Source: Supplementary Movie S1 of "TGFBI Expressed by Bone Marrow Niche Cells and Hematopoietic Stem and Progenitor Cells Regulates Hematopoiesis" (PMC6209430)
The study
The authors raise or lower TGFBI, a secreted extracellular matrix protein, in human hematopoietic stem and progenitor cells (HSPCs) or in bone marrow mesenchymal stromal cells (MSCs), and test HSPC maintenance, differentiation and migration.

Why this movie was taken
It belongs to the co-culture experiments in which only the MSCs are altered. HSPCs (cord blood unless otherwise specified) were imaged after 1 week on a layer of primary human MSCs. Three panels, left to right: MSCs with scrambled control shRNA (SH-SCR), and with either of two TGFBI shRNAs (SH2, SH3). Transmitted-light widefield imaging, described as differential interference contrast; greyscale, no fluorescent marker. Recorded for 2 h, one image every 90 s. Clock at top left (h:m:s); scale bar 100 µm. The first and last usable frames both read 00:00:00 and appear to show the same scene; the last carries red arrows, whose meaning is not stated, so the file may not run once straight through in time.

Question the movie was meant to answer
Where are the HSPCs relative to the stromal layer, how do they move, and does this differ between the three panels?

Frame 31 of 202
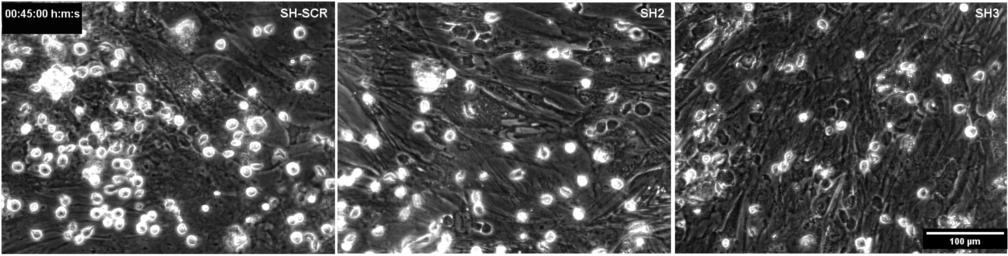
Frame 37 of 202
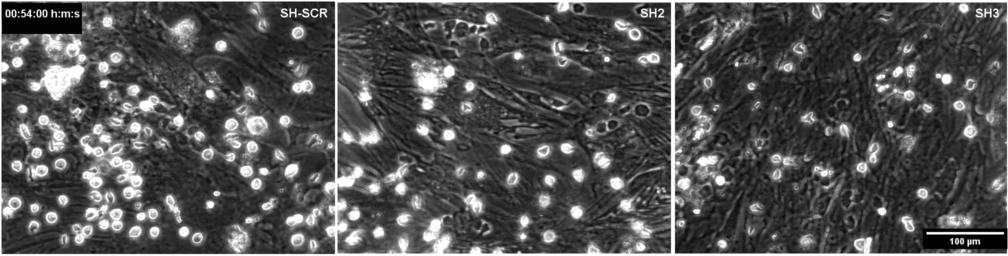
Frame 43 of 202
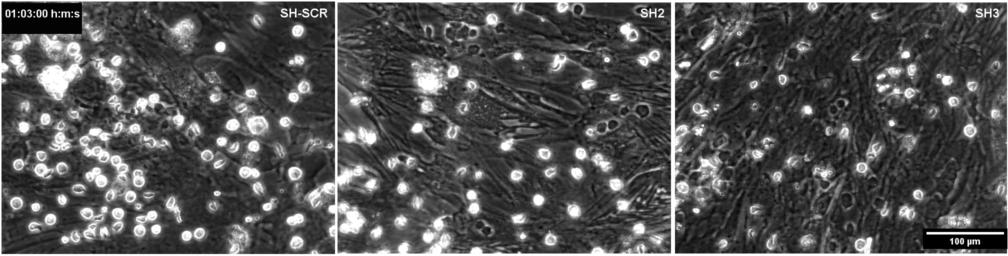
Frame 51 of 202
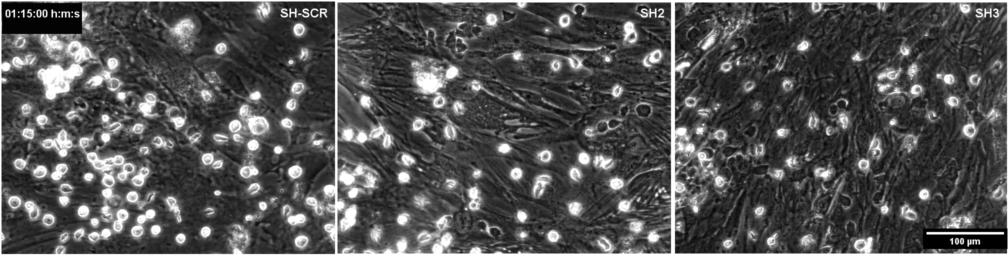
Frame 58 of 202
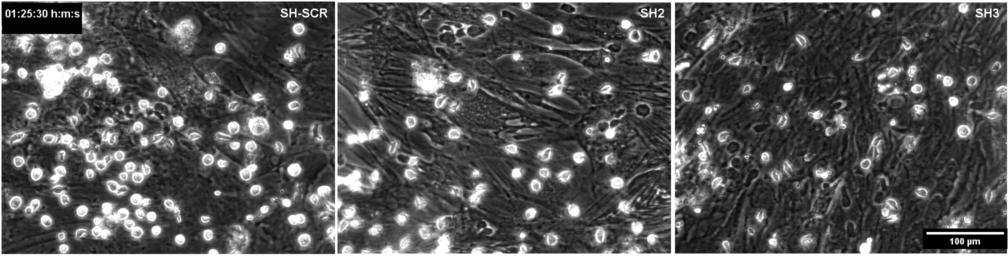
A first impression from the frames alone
One profile repeatedly switches between dark and refractile, as if a cell oscillates through the same gap in the stroma. Frames: a dark irregular profile becomes refractile at about 01:01:30-01:03, dark at 01:06-01:09, refractile at 01:10:30-01:13:30 and dark again at 01:15. Neighbouring dark cells keep their contrast. Knowledge: rounded cells above a layer are bright in this contrast, and cells flattened under it are dark. Inference: the cell shuttles through a reusable gap within minutes, so the sub-stromal position is an exchanging pool, not an end state. TGFBI could then act on entry rate, exit rate or both.

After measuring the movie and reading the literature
One cell repeatedly flips between bright and dark
In a dish of human blood-forming cells on bone-marrow support cells, one cell changed back and forth at least three times between the bright look of cells on top and the dark look of cells beneath, most likely by slipping under the layer and out again near one spot, while seven other dark cells nearby stayed dark.

What is missing comes first: depth was not measured, and no analysis of this movie can supply it. Bright meaning 'on top' and dark meaning 'beneath' is the authors' own phase-contrast convention, not a measurement here.

The observation is real. In the SH2 panel, beside the tip of a stromal cell, one profile is dark at frame 41, bright at 42-44, dark at 45-47, bright at 48-50 and dark from 51, as the first reader wrote. Followed back, it shows three clear returns from dark to bright, and one weak one, within about 75 minutes; its identity across frames 6-9 is inferred. Seven switches from frame 16 on lie within 17 x 8 um; the first loss is about 30 um away.

It is one cell changing, not two overlapping. In frame 42 a single body is part bright and part dark, and in frame 43 no dark body remains. Bright neighbours are all accounted for at frame 48. A true overlap elsewhere leaves both bodies visible. Another bright cell later sits at the same spot for 32 frames without darkening, and neighbours keep their contrast, so optics and focus are excluded.

Whether it passes under the layer is likely but not shown. For: during frames 32-41 the dark cell travels about 40 um into a slot along the stroma and returns; later the dark profile reaches a place occupied by two bright cells and reappears beyond them. Against: in frames 45-47 it darkens without leaving the spot, which spreading and rounding in an open hole could explain. Cells on top also flicker between round and elongated forms. I give passage about 62%.

The wider claim of an exchanging pool is not supported. One cell cycles; two more, one each in SH2 and SH3, return once; 0 of 7 dark SH2 cells checked turned bright in 135 minutes. At most, a minority of dark cells is mobile between states. Nothing here tests TGFBI: there is one field per condition, and my detector mostly finds shape flicker. The cell may be a monocyte, as monocyte markers rise in these cultures.

The paper reports only the percentage under the stroma (Fig 7G). The nearest work opened is reversible passage of monocytes under endothelium (PMC12523990); phase-dim leukaemia cells under stroma are also known (PMC8339057). What remains new is repeated cycling by one cell on marrow stroma, n = 1: a modest caution for snapshot counts.

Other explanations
1. Same cell spreading and rounding on top, or in an uncovered hole between MSCs, without passing under a cell (about 33%). For: dark f45-47 at the bright position; refractile cells on top often alternate round and elongated; f18-25 here is an elongated refractile form. Against: dark phases lose the refractile rim, travel in a slot, and the later path is overlain by bright cells. Test needed: z-stack; cannot be run.
2. A second bright cell sliding over a fixed dark cell (about 3%). Tested and against: dark body gone when the bright one is present; neighbours accounted for. The same test recognises a real overlap at (409,161), where both bodies stay visible.
3. Focus, lighting or splicing artefact (about 1%). Tested and against.
Identity (separate question): the cell may be a monocyte or macrophage, since CD14 and CD36 rise on knockdown MSCs. No marker; untested.

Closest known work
NEAREST: PMC12523990 (passages opened): CD14+ monocytes go under endothelium and return, with time beneath measured; normoglycaemic cells start to return after 45 min. Same: reversible passage of single cells. Differs: endothelium under flow, no repeated cycling at one site in the passages read.
PMC8339057 (passages opened): leukaemia cells on marrow stroma, phase-bright on top and phase-dim buried. Same optical reading; differs in treating these as populations, without tracked crossings in the passages read.
PMC5810271 (passages opened): T cells; 11 of 40 retract pseudopods to the apical side. Incomplete crossing; other cells.
PMC4620509 (passages opened): time-lapse of human HSPCs on the surface of MSCs; no passage beneath in the passages read.
PMC4709770 (searched inside): no match.
Recalled work on three HSPC compartments on MSCs and on pseudoemperipolesis was not found by searches 23-24 and not read; it could contain this.
LEFT AS NEW: repeated back-and-forth switching by one blood-lineage cell on human MSCs, n = 1.

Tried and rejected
First two switch detectors missed about half of the switches seen by eye and were not used. The third found the eight reference switches at the site, but after review most other hits (20 in SCR, 43 in SH3, and part of the 17 in SH2) are round-to-elongated flicker or fast movement of cells on top. Thus the detector cannot separate depth change from shape change, and no rate or panel comparison is claimed. Total dark area reflects display scaling and was dropped. SCR candidate (314,136) lies in a clump and is ambiguous. Test of the 'exchanging pool': dark cells in three arrowed SH2 groups, 0 of 7 switched (24 sampled frames; one of the pair near (605,125) is partly hidden late). The fourth arrowed cluster, near (490,35), was too crowded to follow. Position test: the f45-47 dark phase did not leave the bright site, which weakens that cycle as a passage.

